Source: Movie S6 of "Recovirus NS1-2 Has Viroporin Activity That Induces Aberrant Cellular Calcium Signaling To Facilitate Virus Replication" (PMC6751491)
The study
The authors use live imaging to examine cell calcium during calicivirus infection and test what the viral nonstructural protein NS1-2 does when it is expressed on its own.

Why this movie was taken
It compares NS1-2 from two viruses. LLC-MK2 monkey kidney cells stably expressing the calcium sensor GCaMP6s (green, brighter when cytosolic calcium rises) were transiently transfected with NS1-2 tagged with a red fluorescent protein (red marks cells expressing it; red over green looks yellow). Top panel: Tulane virus NS1-2 (label TV RFP-NS1-2). Bottom panel: human norovirus GII.3 NS1-2 (label U201 RFP-NS1-2). No RFP-only control is shown. Widefield fluorescence, 20× objective. The methods say imaging of transfected cells began 8 h after transfection and ran up to 24 h, and give 1 or 2 images per minute for long-term imaging; no clock is printed, so the exact span and interval of this clip are unsure. Scale bars 25 µm; the two panels are at different magnifications.

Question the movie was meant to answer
How does cytosolic calcium behave over time in cells with and without red NS1-2, and do the two panels look alike or different?

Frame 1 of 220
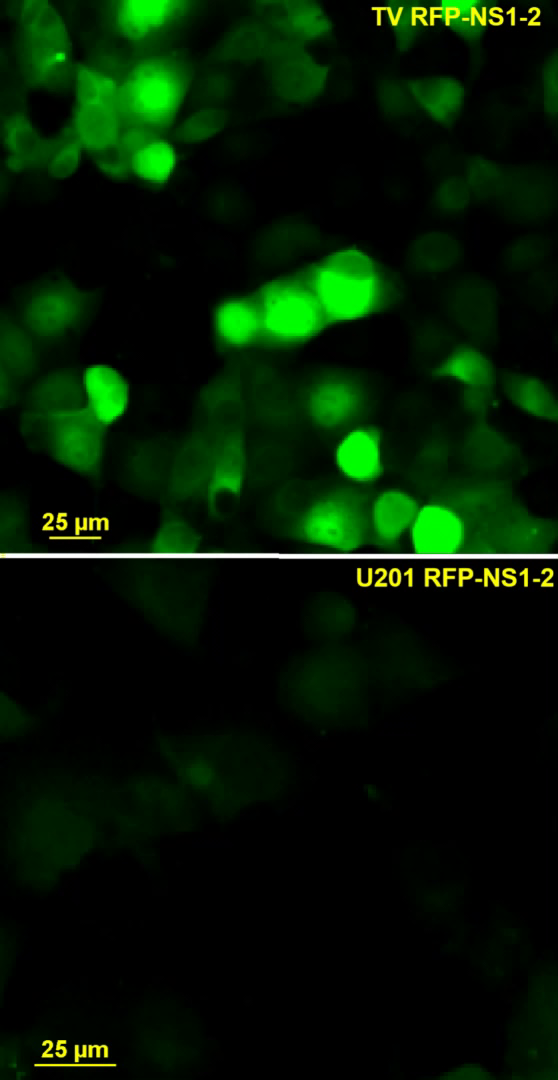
These LLC-MK2 kidney epithelial cells carry GCaMP6s, a calmodulin-based sensor that brightens when cytosolic calcium binds it. A resting epithelial cell typically keeps cytosolic calcium near 100 nM: SERCA pumps load the ER, plasma-membrane pumps export calcium, and brief signals arise when IP3 receptors release stored calcium and store-operated channels refill the ER. Viral proteins can break this balance; rotavirus NSP4 and enterovirus 2B, for example, make ER membranes leaky. The experiment asks whether NS1-2 alone, from Tulane virus or human norovirus, disturbs calcium without the rest of the infection.

No cell shows detectable RFP yet, so NS1-2 has probably not accumulated to visible levels, and this frame serves as an approximate baseline. In the Tulane panel the cells are heterogeneous: most are spread and dim, while a few compact, rounded cells are saturated with GCaMP6s signal. Those could have high calcium, perhaps from stress or early death, but rounding thickens the light path and sensor expression varies between cells, so one frame cannot decide. The norovirus-panel cells are uniformly faint, consistent with resting calcium; exposure and sensor level may differ, so the panels' absolute brightness should not be compared. Changes within each cell over time will be the informative measure.

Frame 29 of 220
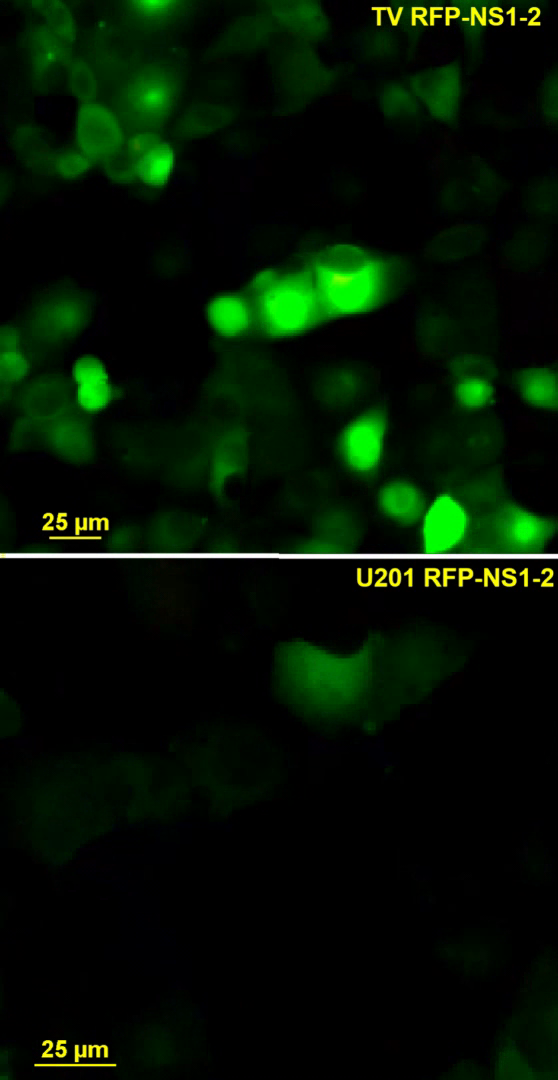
RFP-NS1-2 is just becoming detectable, while calcium signalling is already under way in cells without visible RFP. In the Tulane panel, one compact cell falls from near-saturated GCaMP6s signal to dim and recovers within about ten frames, keeping roughly the same size. Its earlier brightness therefore reflected high calcium, not just thickness or sensor level. Other RFP-negative cells flare and fade, probably through store release followed by SERCA and plasma-membrane pump clearance, so signalling alone does not identify an NS1-2 effect.

The first clear RFP forms a small patch within the last cell of the bright cluster, suggesting local accumulation, perhaps on membranes. That cell was saturated before RFP became visible, so its high signal cannot yet be attributed to NS1-2, although undetectable protein could act earlier.

In the norovirus panel, one cell brightens gradually over the second half of the interval without clear RFP. This suggests a sustained calcium rise rather than a brief spike; its cause is unresolved.

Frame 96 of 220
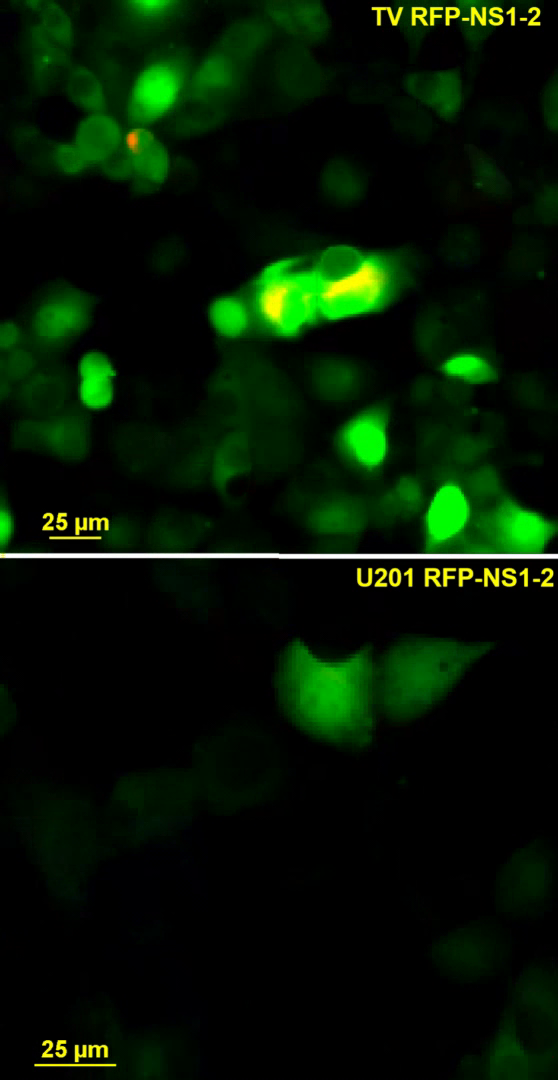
NS1-2 accumulates quickly in two touching cells of the bright Tulane cluster, where RFP climbs steeply to about frame 44 beside a round, RFP-poor region that is probably the nucleus. NS1-2 of caliciviruses is known to associate with ER and Golgi membranes, so this perinuclear pool probably sits where it could affect stored calcium. GCaMP6s stays high in both cells, but it was saturated before RFP appeared. Frames 47 to 95 hold a single image, so they give no evidence of steady calcium; in the one step to frame 96, RFP spreads and GCaMP6s brightens.

In a separate compact group, calcium signalling precedes visible NS1-2. Its lower cell flares at frames 34 and 44 and dims between, with no RFP of its own. Its upper cell flares at 32, just before a small RFP patch shows at its edge by 34 to 36. NS1-2 below detection could act this early, but so could transfection stress. A crescent-shaped RFP-negative cell dims at 39 and recovers by 41.

In the norovirus panel, the bright cell's GCaMP6s about doubles by frame 44, with a dip at 39, and eases slightly by 96. Its neighbour rises more slowly to about twice its starting level. Only a barely detectable RFP focus is present, at 96 in the brighter cell, while the border between them opens, suggesting retraction.

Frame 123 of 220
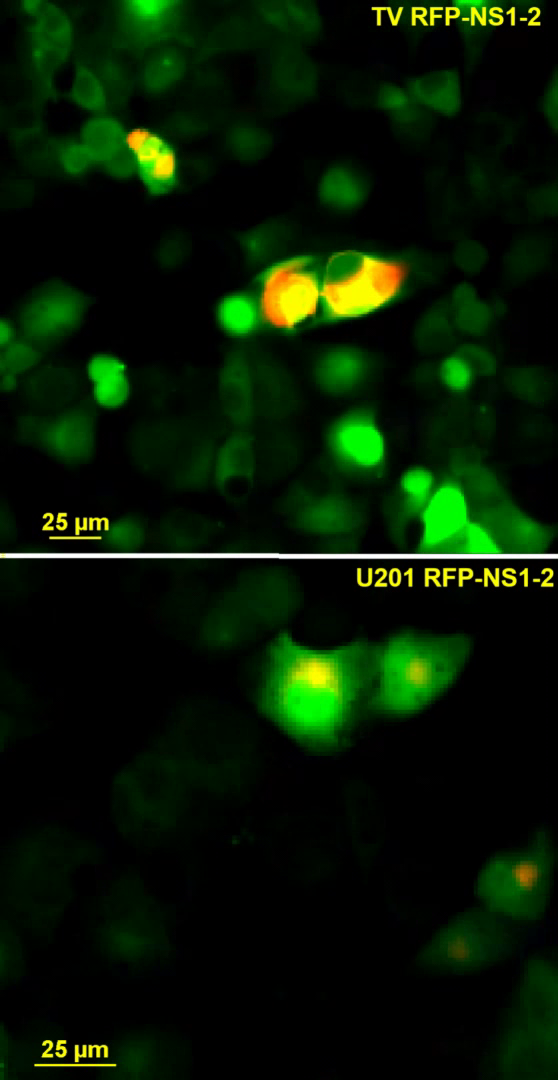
Calcium and RFP-NS1-2 now rise together in the norovirus panel. The brighter cell, already elevated, gains a clear RFP focus by about frame 101 as GCaMP6s climbs to near saturation at its centre by 106. Its neighbour's focus appears around 106 to 108, and its GCaMP6s nearly doubles at 116 before fluctuating. Both were therefore probably transfected. NS1-2 below detection could have raised their earlier calcium, but so could transfection stress, and retraction thickens the cells. The single focus suggests a perinuclear membrane pool, probably ER-derived, since NS1-2 of genogroup II noroviruses localizes to ER and lipid droplets whereas the genogroup I protein was placed at the Golgi (PMC10053803). Two dimmer cells gain foci around 116 to 121 with only modest GCaMP6s signal, so the response varies.

In the Tulane panel, RFP spreads through much of both cluster cells while GCaMP6s stays high. In the compact group, a second RFP focus appears in the lower cell around frames 104 to 106. Calcium then flares at 108 mainly in the upper cell, at 113 in the lower one and at 123 in both, dimming between. The timing links NS1-2 and calcium more closely, though the lower cell also flared before it showed RFP.

RFP-negative Tulane cells still signal: the crescent-shaped cell dims, flares and dims again between frames 101 and 111, showing that its calcium clearance works.

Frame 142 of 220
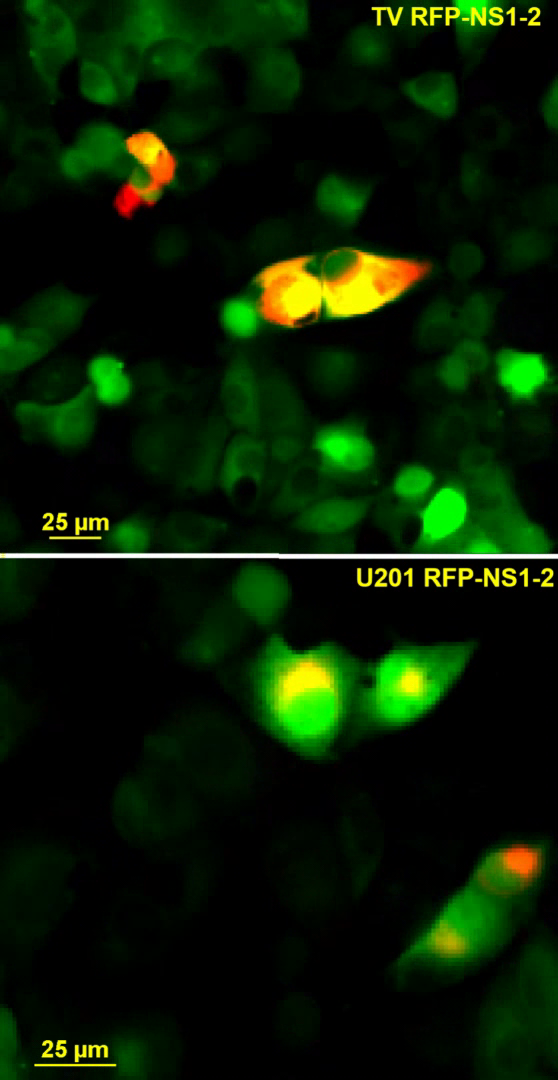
NS1-2 keeps accumulating in both panels, and calcium follows different courses in individual expressing cells. In the norovirus panel, the RFP focus of the brightest cell grows into a cap against a round, RFP-poor area, probably the nucleus. Its neighbour's focus also grows and its GCaMP6s fluctuates, then brightens by about frame 136. In the later pair, both foci enlarge before the lower cell's GCaMP6s rises between frames 139 and 142. This order is more consistent with an NS1-2 effect, but it is only one recent rise.

In the Tulane panel, the centres of the two cluster cells stay near saturation. In the compact group, the lower cell's GCaMP6s falls to about a third by frame 125 while its RFP increases, so its flare at 123 was transient; the upper cell stays moderately bright. Below them, a new RFP-positive area appears with little GCaMP6s signal, so RFP level alone does not predict calcium.

Cells without visible RFP also signal: the crescent-shaped one flares at about frames 132 and 137, dimming between, while another rises by 130 and stays bright to 142. A compact RFP-negative cell holds near-saturated GCaMP6s for nearly all of this interval. Sustained elevation is therefore not exclusive to visibly RFP-positive cells.

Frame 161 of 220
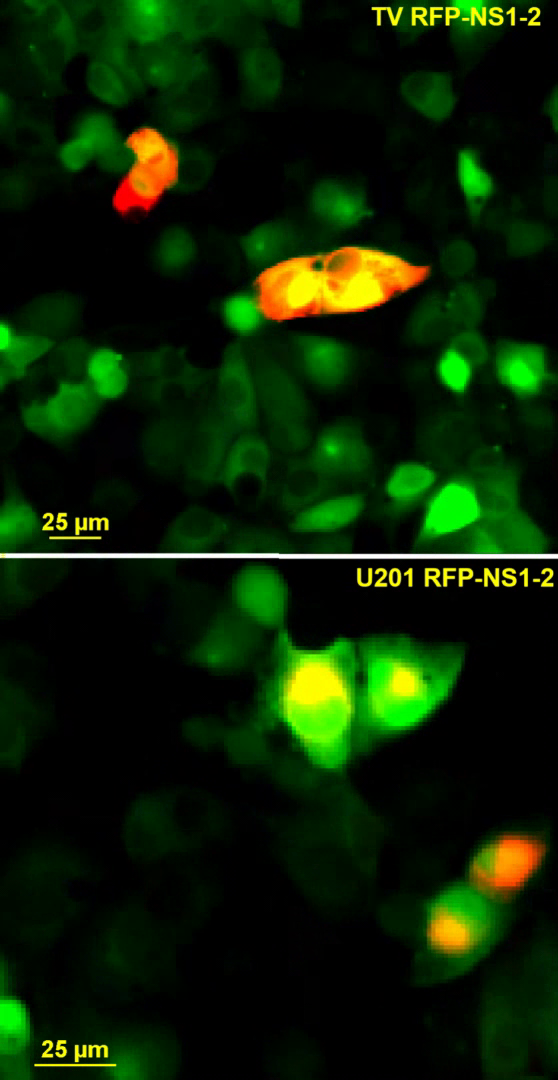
Calcium in the later norovirus pair now fluctuates rather than simply staying elevated. The lower cell's GCaMP6s rise is lost by about frame 148, stays mostly low while its RFP focus strengthens, then returns around 159 to 161. Its partner brightens briefly near 154 to 156 as its RFP area expands. The earlier rise was therefore one transient, and the recurrence modestly strengthens the link to NS1-2. The falls show that these cells can still clear calcium, probably through SERCA and export pumps. In the first norovirus pair, the brighter cell stays high as RFP spreads around its probable nucleus, while the second cell dips at 152 and recovers by 154.

In the Tulane cluster, GCaMP6s eases to its lowest mean level so far while RFP stays high, most clearly toward the cell edges, so the cluster's calcium is probably falling somewhat rather than locked at a maximum. The compact group also accumulates RFP, with only modest calcium brightening around 152 to 154.

Cells without visible RFP still signal: one beside the cluster flares at frames 154 to 156 and fades, another dips at 147 and recovers, and two flare at 161. A compact RFP-negative cell that had held near-saturated GCaMP6s since about frame 10 dims to well under half. Neither repeated transients nor long elevation is specific to visible NS1-2.

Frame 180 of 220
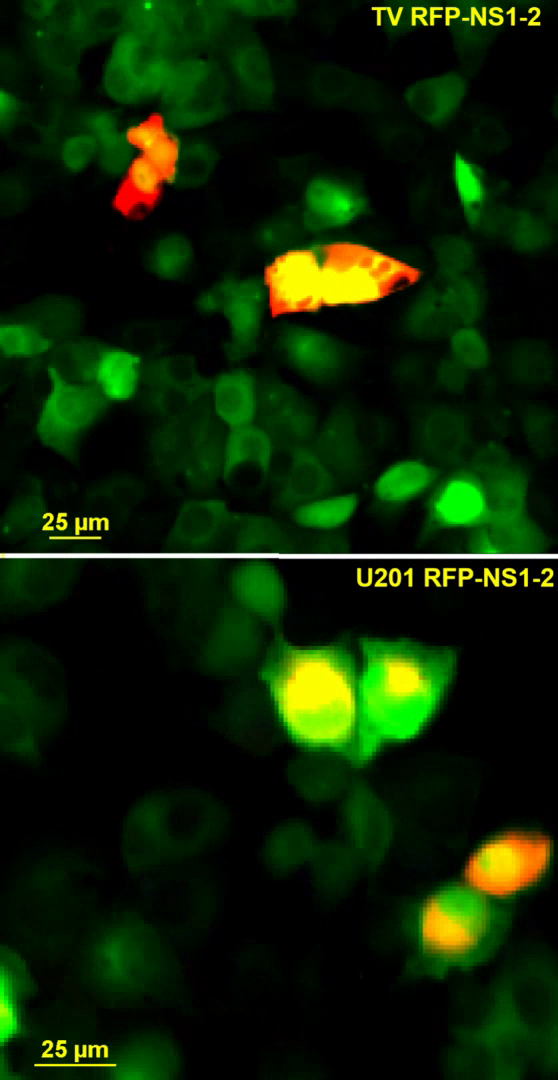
Calcium is still dynamic in the NS1-2-expressing cells of both panels. In the Tulane cluster, GCaMP6s surges relative to RFP through most of both cells between frames 164 and 166, then stays high centrally while RFP dominates the edges. Dark, vacuole-like spaces become clearer near one cell's tip, possibly from stress or swollen membranes. The compact group flares at frame 173 and falls by 178, another transient, while its RFP-rich lower part shows little GCaMP6s signal.

The round RFP-negative cell touching the cluster, high in GCaMP6s since the start, brightens with the 166 surge, then shrinks and loses most of its signal from 173. Only an irregular, dim shape remains there, which suggests sensor loss or lysis, though detachment or a focus change could also contribute.

In the norovirus panel, the second cell of the first pair dims by frame 171 and recovers by 173, so its elevation is not a fixed plateau and some clearance persists. The later pair continues to fluctuate, its upper cell gradually brightening.

Other cells without visible RFP also spike: a Tulane cell flares at about frames 161, 169 and 176, and a norovirus-panel cell flares at 164 only. Since the lost neighbour had also kept its calcium signal high, a raised level between peaks does not by itself mark NS1-2 expression.

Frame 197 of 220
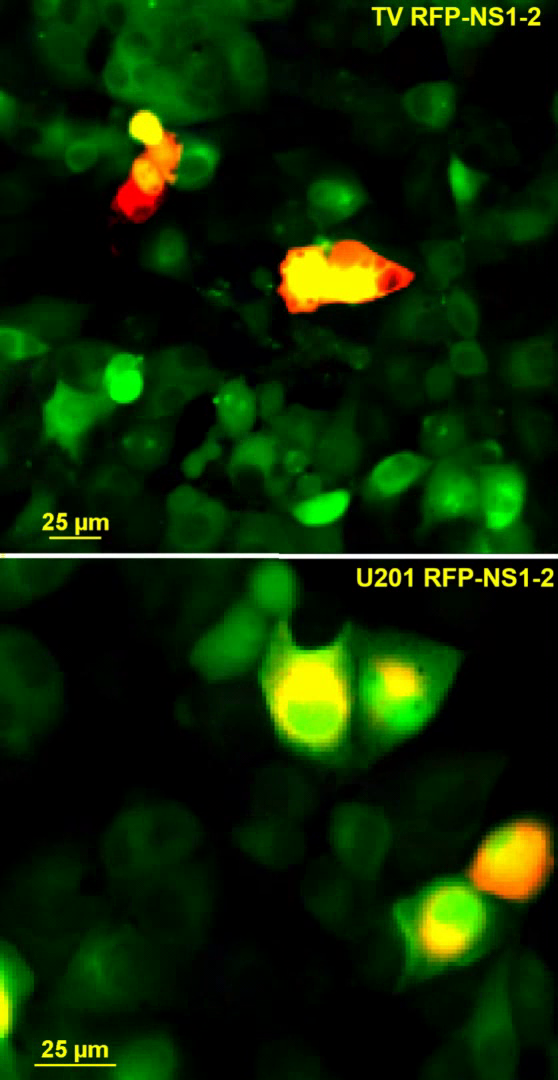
One NS1-2-expressing cell now holds calcium high while its membrane blebs. In the compact Tulane group, the uppermost cell gains GCaMP6s signal by frame 183, stays bright with surface blebs to about 195 and has rounded up by 197, while the middle and RFP-richest lower parts change little. RFP level alone still does not predict calcium. Blebbing and rounding suggest calcium overload or early death. The Tulane cluster shortens from about 76 to 66 µm, consistent with retraction, and its GCaMP6s dips around 185 to 188 before partly recovering.

In the norovirus panel, the lower cell of the later pair, previously fluctuating, brightens by frame 185 and remains elevated. The second cell of the first pair instead falls at 183, 190 and 197 and regains its earlier level at 192 to 195, so its elevation is repeatedly reversible. A cell at the field edge that had flared without visible RFP first shows clear RFP around 185.

Cells without visible RFP also change: one bright Tulane cell dims by frame 190 and rebounds at 192, its neighbour flares at 190, and others nearby break into small rounded bodies. General culture stress or transfection toxicity could therefore contribute.

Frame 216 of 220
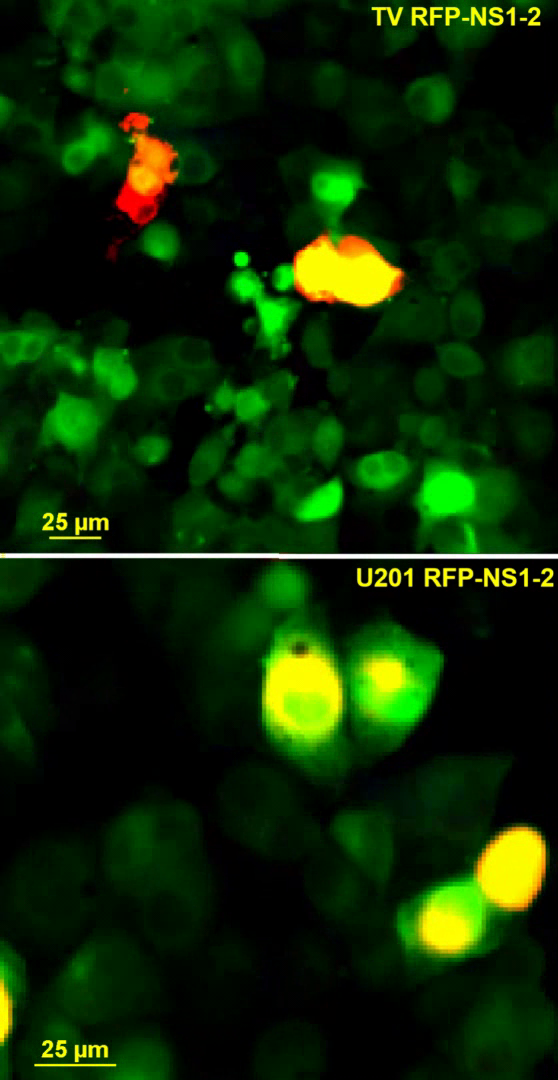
Calcium elevation in one Tulane NS1-2 cell now ends in apparent death. The blebbed, rounded uppermost cell of the compact group keeps high GCaMP6s through frame 200, loses it in a single step by 202, then shrinks and fragments while retaining RFP. Membrane rupture probably released soluble sensor while NS1-2 stayed bound or aggregated; calcium clearance alone would not explain the collapse. The cluster contracts further, from about 66 to 54 µm, and GCaMP6s rises into its formerly RFP-dominated tip by about frame 211.

In the norovirus panel, the later pair's upper cell gains GCaMP6s from about frame 202 and is near saturation by 211 to 216 as it becomes a compact oval, while its partner stays bright and keeps spread cytoplasm. The first pair's second cell drops sharply at 207 and largely recovers by 209, so calcium clearance still works there. Its brighter neighbour's concave edge closes around a dark gap.

Cells without visible RFP spike too: one above the cluster flares at 202 and again around 207, dims by 211 and flares at 216. Beside the cluster, where a round RFP-negative cell was lost earlier, rounded fragments and an irregular cell brighten steadily, so sustained elevation and apparent death are not specific to visible NS1-2. Both proteins accompany high, fluctuating calcium, but without an RFP-only control causation remains unproven.

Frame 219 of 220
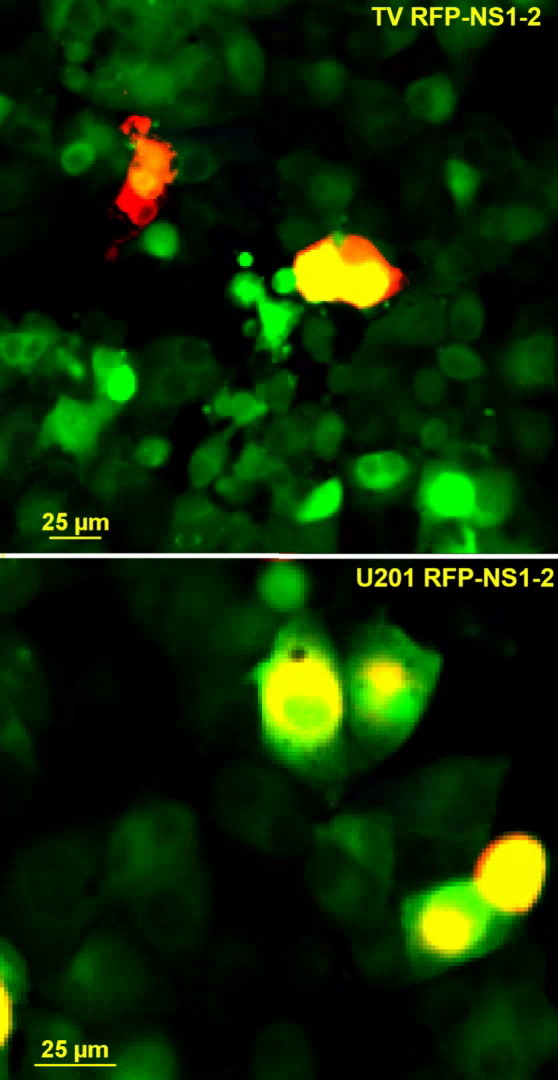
Calcium continues to cycle in cells without visible RFP while most NS1-2-expressing cells hold it high. Only one new image separates this frame from the last note, so spikes are coarsely sampled. In the Tulane panel, the RFP-negative cell above the cluster falls from its flare to well under half, showing effective clearance, while another at the lower left saturates again. The cluster stays near saturation, and the compact group stays RFP-rich; its collapsed uppermost cell shows no GCaMP6s recovery, consistent with sensor loss.

In the norovirus panel, the upper cell of the later pair is near saturation in both signals and compact, while its partner stays bright with angular, spread cytoplasm, so high calcium has not led to rounding in both. The first pair's second cell dims modestly, another reversible fluctuation.

Overall, both NS1-2 proteins accompany prolonged, fluctuating calcium elevation, but some RFP-negative cells show it too. Store leak with store-operated entry could explain the effect in expressing cells: rotavirus NSP4 releases ER calcium and activates that entry (PMC12172428). Neither step was tested here, and overexpression stress remains possible.

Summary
Epithelial cells keep cytosolic calcium low by pumping it into the ER and out of the cell; store release and calcium entry raise it. GCaMP6s reports this balance while RFP-NS1-2 accumulates. Real time is uncertain, so I use frame numbers; frames 47–95 are one held image. In the Tulane panel, two adjacent cells are already bright at frame 1, show RFP from about 24–32, and keep high calcium with dips and surges (a fall by 161, a surge at 166) as they contract from about 76 µm at 180 to 54 µm at 219. In a compact group, cells flare at 32, 34 and 44, mostly before their own RFP is visible, then again at 108, 113, 123 and 173. One of them stays high from 183, blebs, rounds, loses GCaMP6s by 202 and fragments. In the norovirus panel, one pair brightens before its RFP foci appear near 96–108, then rises further; one of its cells fluctuates strongly to the end. A second pair fluctuates from about 139, and both its cells are bright by 219. Cells without visible RFP spike and recover throughout; some stay bright for more than 100 frames, and some break up. NS1-2 might leak ER calcium and trigger store-operated entry, but this movie tests neither.

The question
The movie answers partly. Most cells with visible NS1-2 hold calcium high for long periods with fluctuations superimposed, while many cells without visible RFP show separate spikes and return to dim (frames 101–111, 161–180, 213–219). The difference is not absolute: at least three RFP-negative Tulane cells stay near saturation for most of 100 frames or more, one of them touching the cluster until about 170, and RFP-rich Tulane cells in the compact group show little GCaMP6s. The panels look broadly alike, both having prolonged, fluctuating elevation (161, 197, 219). Clear fragmentation of an expressing cell occurs only in the Tulane panel (202–219), and norovirus-panel cells without RFP spike far less. Few expressing cells, saturation, the held frames and no RFP-only control prevent a causal conclusion or a comparison of strength.

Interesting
1. Calcium rises before visible RFP in the first norovirus pair, in the compact Tulane group and in a norovirus cell at the field edge, which flares from about 149 but shows RFP only from about 185. Low NS1-2 may suffice, RFP may mature slowly, or stressed cells may express more. The order is fairly certain, the cause is not. An RFP-only control and a faster-maturing tag would test it.

2. Both proteins first appear as local patches beside a round, probably nuclear, region. Tulane NS1-2 then fills most of the cluster cells by about 118, whereas the norovirus protein keeps a brightest focus longer. This could reflect different membrane targeting or just expression level and time. Confidence is low; confocal imaging with ER, Golgi and lipid-droplet markers at matched expression would help.

3. RFP-negative Tulane-panel cells flare often, and those beside the cluster brighten as rounded fragments late (202–219). In the study's mock-inoculated, untransfected recording (Movie S1) such large flares are rare, although sampling and display differ. Undetected NS1-2, transfection stress or a released signal could explain this; rotavirus-infected cells release ADP that drives calcium waves in uninfected neighbours (PMC10790754). Confidence in any link is low, since no spreading wave was seen. Purinergic blockers or apyrase, with fast imaging of cells near and far from expressers and a mock-transfected well, would test it.

